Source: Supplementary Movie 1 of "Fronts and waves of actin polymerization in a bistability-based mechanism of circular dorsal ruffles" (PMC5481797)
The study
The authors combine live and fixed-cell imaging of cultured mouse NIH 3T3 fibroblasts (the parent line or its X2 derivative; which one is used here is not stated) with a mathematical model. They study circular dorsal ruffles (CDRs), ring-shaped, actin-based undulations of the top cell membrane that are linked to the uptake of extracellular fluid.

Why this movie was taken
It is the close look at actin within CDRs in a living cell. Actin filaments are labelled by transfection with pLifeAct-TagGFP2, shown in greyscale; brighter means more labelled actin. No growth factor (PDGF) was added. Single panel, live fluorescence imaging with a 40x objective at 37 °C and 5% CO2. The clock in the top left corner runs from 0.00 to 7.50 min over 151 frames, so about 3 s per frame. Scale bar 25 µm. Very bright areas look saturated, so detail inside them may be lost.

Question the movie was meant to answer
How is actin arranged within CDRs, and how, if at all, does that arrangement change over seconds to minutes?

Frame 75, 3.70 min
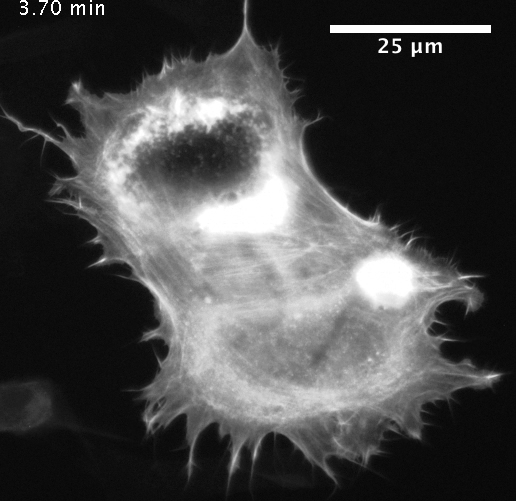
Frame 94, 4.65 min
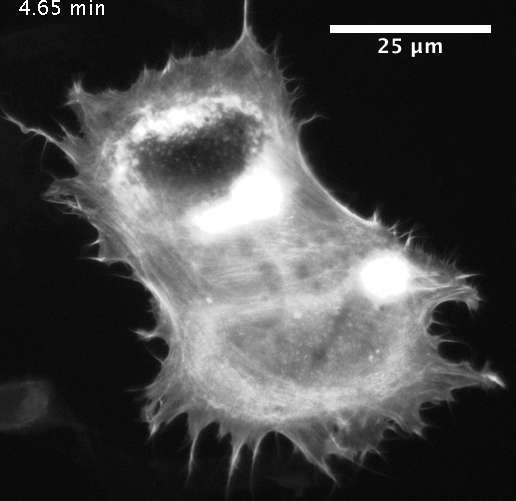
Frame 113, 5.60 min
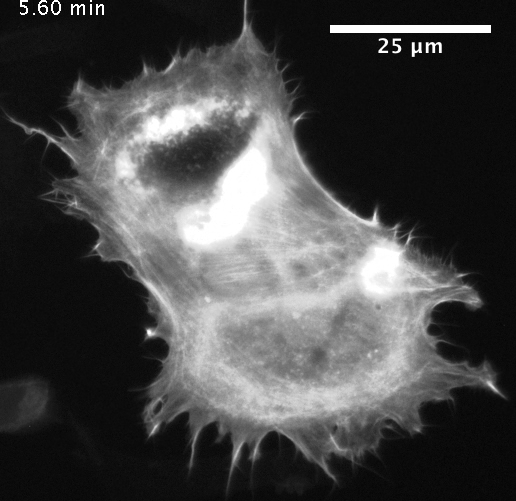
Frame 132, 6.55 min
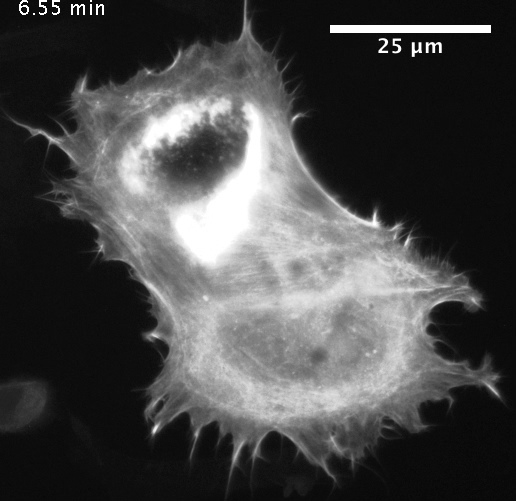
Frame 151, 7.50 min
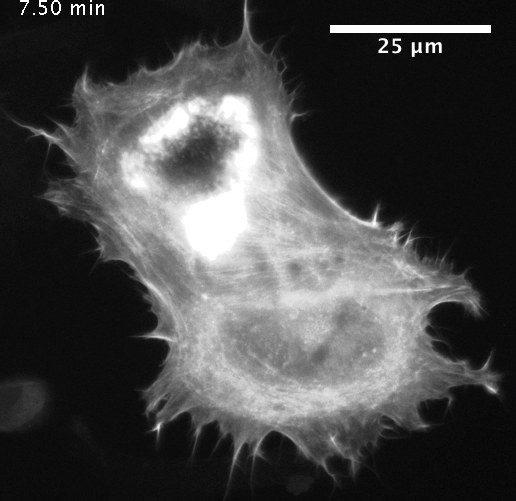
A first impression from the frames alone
The free end of the wall curls into a hook, fills, and is left outside the ring as a separate dense block. Seen: the wall's outer end grows beyond the ring, curls around a small dim gap from about frame 103, and the gap fills by about frame 135. By frame 151 a saturated block about 10 µm across sits beside a smaller ring. The second ruffle went through the same sequence (hooked arch, filled hollow, compact mass) in frames 1-31. Established knowledge: in excitable media, broken wave ends tend to curl. Inference: free ends of dorsal actin walls may curl like spiral tips and seed small cups, so a ring can divide into a daughter structure.

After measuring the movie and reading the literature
Actin wall's end hooks, then fills in
In one fibroblast, one end of a bright actin wall bordering a closing ring bends into a small hook that fills within about a minute, but it stays joined to the ring, and the display setting exaggerates how large and solid it looks.

The claim needs three tests that cannot be run here: unsaturated or three-dimensional images, a fluid tracer, and a broken front in the model. What follows rests on one event in one of two ruffles in one cell.

A circular dorsal ruffle is a ring of polymerising actin on the cell's upper surface that expands, reverses and closes. Here the outward-facing side is clumpy and the side facing the cell middle is a dense wall. The first reader saw the wall's end curl, fill and be left behind, and proposed that free ends curl like spiral tips and seed daughter structures.

The bending is seen: a notch from about frame 104, a J-shaped hook by 114-127, filled by about 135. The outer edge advances about 4.7 um, then falls back. Drift is negligible. But the hollow is strong only near the display ceiling: 9.5 um2 at grey level 238, 3.0 at 225. It is a shallow dip in a bright area.

Display matters further. Every frame carries nearly the same grey-level histogram, so when the second ruffle fades, the wall must gain its saturated pixels (r=-0.999). Apparent swelling is largely imposed. Filling itself survives: all 84 gap pixels brightened past level 240, against 2.6% of 2529 similar pixels elsewhere.

Two parts fail. A near-saturated bridge still joins block and ring near the end, and about half the block's area was bright beforehand. The second ruffle's arch was present at the start and closed as one arm retracted, then hollowed and vanished.

Neither of two other live movies repeats it. In movie 4 the wall end stays blunt and a spot opens into block plus ring, the opposite order. Movie 6's open ends neither fill nor detach in the frames sampled. The model's spirals are thin rotating bands.

The simplest reading, inferred, is that one corner of a contracting front lagged, bulged and closed on a small hollow while the ring shrank from 240 to 75 um2. A folding sheet is a close rival. Spiral curling is weak: at most half a turn, no rotation, no detachment. In its favour, the rim beyond the hook is dim, so the end is nearly free.

The source paper does not describe the event; its close-up and kymographs cover the opposite side of the ring. It reports spirals and break-up elsewhere, and the same group had reported spiralling ruffles and ruffles separating into arcs. Only the local, still attached bending and filling is left as new.

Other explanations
1) Upright ruffle sheet folding or leaning, seen in projection, with out-of-focus light closing the gap. For: wall thick and blurred; hollow shallow and confined to near-clipped levels; the source paper warns that projection overestimates actin where CDRs are tall. Against: smooth opening and closing over about 1.5 min with an advancing outer edge, but that does not exclude it. About 0.3.
2) Spiral-tip curling of a free end that seeds a daughter cup. For: spirals and dividing CDRs exist in these cells; the wall end is nearly free, rim only 179-187 at 120-135 degrees in f109-118 against >=250 in the wall. Against: half a turn at most, no rotation, no detachment, edge retreats, rim recovers to 202-243 by f151. About 0.1.
3) Display artefact alone. For: fixed histogram, r=-0.999, concavity level-dependent. Against: edge advance at all levels and the gap-versus-control rank test. About 0.05 for the shape change; the growth in saturated area is largely forced by display.

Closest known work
Nearest: PMC4289068 (opened by passages; its figures and movies could not be viewed): fibroblast CDRs from the same group; spirals (5-10 min per rotation), CDRs that separate into arc-shaped parts that continue to propagate (Fig. 3D, S9 Movie), reversal at nucleus and edges. Same: a CDR front losing ring form and dividing, and spiral behaviour. What is left as new: only the local detail that one wall end bends and fills while still attached.
PMC8355319 (opened by passages): macrophage ruffles curl or roll back and fuse to form macropinosomes, small ones beside larger ruffles. Same: a curved ruffle closing on a hollow. Differs: cell type, 3D imaging.
PMC7616836 (opened by passages): review; Dictyostelium cups split, fuse and close. Differs: organism.
PMC5481797 (source, opened): spiral and break-up regime.

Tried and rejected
Saturated area as a measure of growth: rejected, fixed in each frame by histogram matching. Enclosed-minimum search for the hollow: picked unrelated dim spots in most frames, replaced by convex-hull concavity and fixed-site rank. Concavity at one threshold: re-run at five levels, and strong only at 238 and 248. My earlier view that the end is not free because a rim continues: withdrawn, the rim is dim at 120-135 degrees in f109-127. Dark spot under the second ruffle as a new macropinosome: already there at f91 and still at f141. Movie 4's block plus small ring as a repeat: reverse order. Not run: unsaturated or 3D imaging, fluid tracer, a broken front in the model. Movie 5 (model) not opened.

